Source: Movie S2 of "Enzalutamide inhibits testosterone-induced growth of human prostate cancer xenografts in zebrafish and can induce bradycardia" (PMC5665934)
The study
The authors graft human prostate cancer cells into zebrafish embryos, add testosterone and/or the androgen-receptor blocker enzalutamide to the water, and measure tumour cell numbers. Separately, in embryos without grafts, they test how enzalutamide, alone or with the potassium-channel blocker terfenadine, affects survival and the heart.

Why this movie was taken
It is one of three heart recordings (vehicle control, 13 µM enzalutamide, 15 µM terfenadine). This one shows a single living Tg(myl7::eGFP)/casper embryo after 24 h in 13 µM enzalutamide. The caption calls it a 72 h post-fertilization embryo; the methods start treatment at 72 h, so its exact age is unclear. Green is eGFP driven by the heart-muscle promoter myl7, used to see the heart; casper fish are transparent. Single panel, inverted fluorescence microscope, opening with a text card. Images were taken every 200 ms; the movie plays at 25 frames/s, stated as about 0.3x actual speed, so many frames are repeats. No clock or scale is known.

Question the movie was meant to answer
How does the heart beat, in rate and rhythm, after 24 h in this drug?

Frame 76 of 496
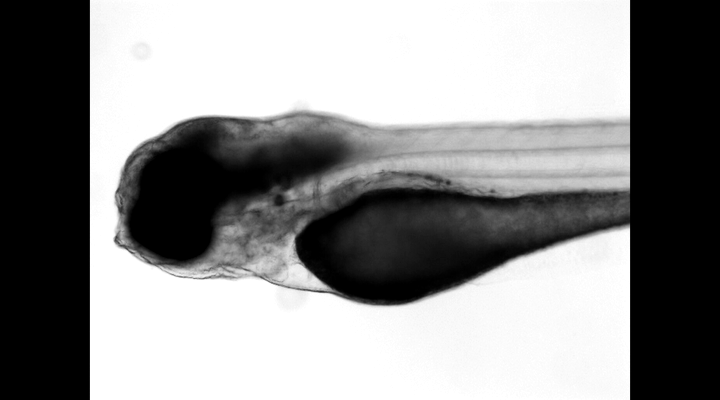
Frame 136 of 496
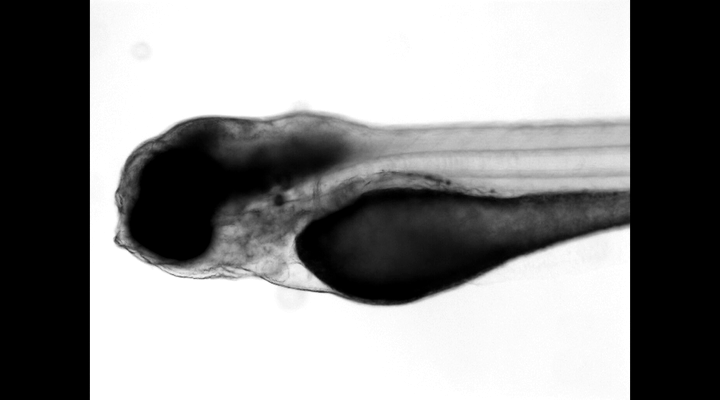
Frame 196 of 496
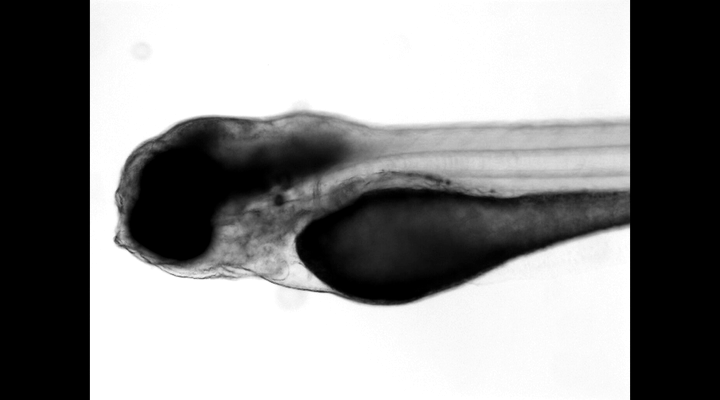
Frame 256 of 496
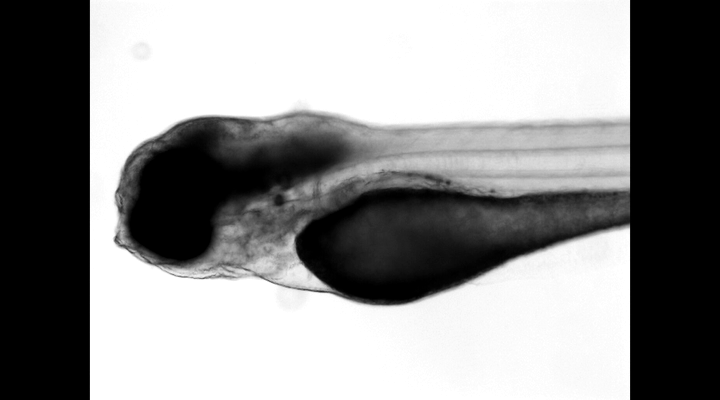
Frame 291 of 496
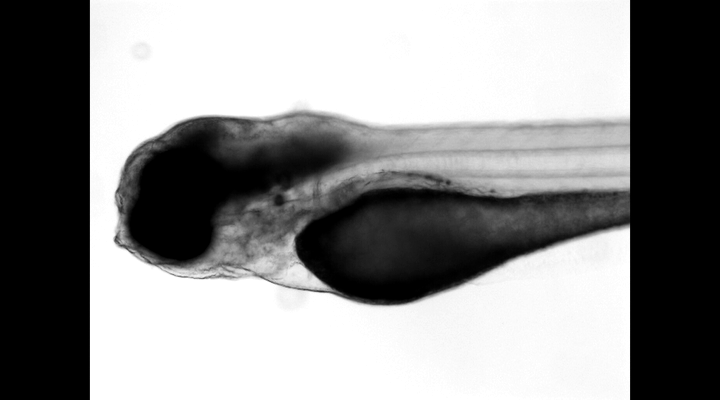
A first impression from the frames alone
Opaque brain alongside a slow but working heart. Seen: a dark mass runs from the eye through the hindbrain, while the trunk and notochord still transmit light well. My earlier comparison found translucent brains in the vehicle and terfenadine embryos. Established: dying embryonic neural tissue scatters light and looks opaque, and enzalutamide enters the mammalian brain, where it can act on GABA-A receptors. Inference: the drug or general toxicity may injure neural tissue, so the slow heart could be part of wider damage and not a purely cardiac effect. A rolled head with the far eye in view explains some darkness in front but less well the hindbrain part.

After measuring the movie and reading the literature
Opaque brain in one drug-slowed fish embryo
In the single filmed zebrafish embryo given 13 µM enzalutamide, the hindbrain passes only about 5% of the light although the heart still beats and the trunk is clear, which suggests injured nervous tissue, but cell death and the cause were not tested.

What could not be tested comes first. There is one enzalutamide embryo, no cell-death stain and no equally tilted control in the movies, so neither repetition nor cause can be established.

What is seen is clear. In 1 of 1 enzalutamide embryos, and in neither of the two comparison embryos, a soft dark mass fills the head from the eyes through the hindbrain and stops just behind the ear. Hindbrain transmission is 5%, against 55% in vehicle and 60% in terfenadine; caudal hindbrain 10%, 63% and 71%. Dorsal trunk, notochord and jaw are similar in all three, so exposure alone does not explain it.

Two measurements limit this. The yolk is also two to three times darker, so the change is not brain-only, and the fish is measurably less sharp than the others.

The embryo is rolled, with both eyes showing, which accounts for some darkness in front. It is a poor explanation for the hindbrain: rolled embryos in the paper's Figures 2 and 3 have clear hindbrains. That comparison is by eye, between images with different contrast.

The heart beats, 2.3 to 2.5 times slower than in the vehicle embryo over about three cycles. The paper's averages give 1.6, so this animal may be worse than typical. Flicker along the trunk vessels suggests blood flow, but tissue motion was not removed. Poor circulation could itself have harmed the brain. The terfenadine embryo, with a clear brain, only weakly argues otherwise: it is slow in GFP, not in brightfield.

Neural injury is the best reading, about 75%. Reduced transparency has been used elsewhere as a sign of brain cell death in zebrafish larvae (caption), and sart1 mutants combine brain necrosis with weak heartbeat and circulation. That enzalutamide caused it is likely but unproven: at 13 µM all embryos survive day 1 and most survive day 2, yet 43-60% are dead by day 4. A direct neural action, GABA-A receptors, or an effect on heart rate are untested.

The source paper does not mention the brain or necrosis, and its plots for this experiment show only survival and heart rate. At 5 µM its figures show clear heads. The searches found no report of it; adult zebrafish studies are behavioural.

So this is a new case of a known sign, in one animal. Cell-death staining across doses, with standard orientation and heart rate scored in the same embryos, would settle it.

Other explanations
1. Tilt and far-eye overlap, about 7% as full cause. For: two eye lobes; it explains part of the front. Against: does not reach the caudal hindbrain; rolled embryos in Figs 2-3 are clear; apparent OD is about 5 times vehicle. Tilt angle was not measured.
2. Focus or contrast scaling, about 6%. For: measurably softer edges; darker yolk. Against: trunk, notochord and jaw are similar; defocus blurs but should not darken a broad area tenfold.
3. Opacity secondary to poor circulation, about 15% (a route to injury, so it overlaps with the main reading). For: beat 2.3-2.5 times slower, small GFP-area swing. Against: vessel flicker suggests flow; embryos of this age obtain oxygen largely by diffusion (established). The terfenadine embryo is only a weak control: slow in GFP (8.9 frames per beat) but not in brightfield (5.0), and never as slow as this one.
4. Sporadically sick embryo, not a drug effect, about 25%; also overlaps with injury. For: n=1; slower than the group average ratio (2.3-2.5 vs 1.6); day-1 survival is 100%. Against: called representative in Methods, and 43-60% of fish at this dose die by day 4.
5. Pigment or drug precipitate, about 3%. Casper lacks body melanophores (established); no particles seen.

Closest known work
Nearest opened: PMC7690441 (sart1 mutant). Same: brain necrosis with reduced heartbeat and circulation in zebrafish larvae. Differs: genetic, forebrain, supported by caspase-3 staining.
PMC12984835 (opened). Same drug and species, brain effects proposed. Differs: adult, sublethal, behaviour; cites the source paper for bradycardia and death; no brain opacity in passages read.
PMC5665934 (source, opened): same embryo and drug, no mention of brain.
PMC5558642 (not opened; caption returned). Same optical sign, reduced transparency as brain- or liver-specific cell death. Differs: metronidazole with nitroreductase neurons, tamoxifen liver.
Left as new: an opaque brain in one larva under enzalutamide. Not found in ten searches of open-access titles and abstracts, which do not cover full texts or closed papers.

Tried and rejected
Midbrain transmission dropped as main measure (far-eye overlap). First GFP beat estimate discarded still frames; replaced by fixed five-frame sampling. Absolute bpm not used because the time base is inconsistent. Terfenadine as proof that a slow heart leaves the brain clear: weakened, because its brightfield and GFP rates disagree. Vessel flicker as proof of circulation: weakened to 'suggests', because tissue motion was not removed. Measuring the tilted figure embryos: not possible, only movie frames are in /data.

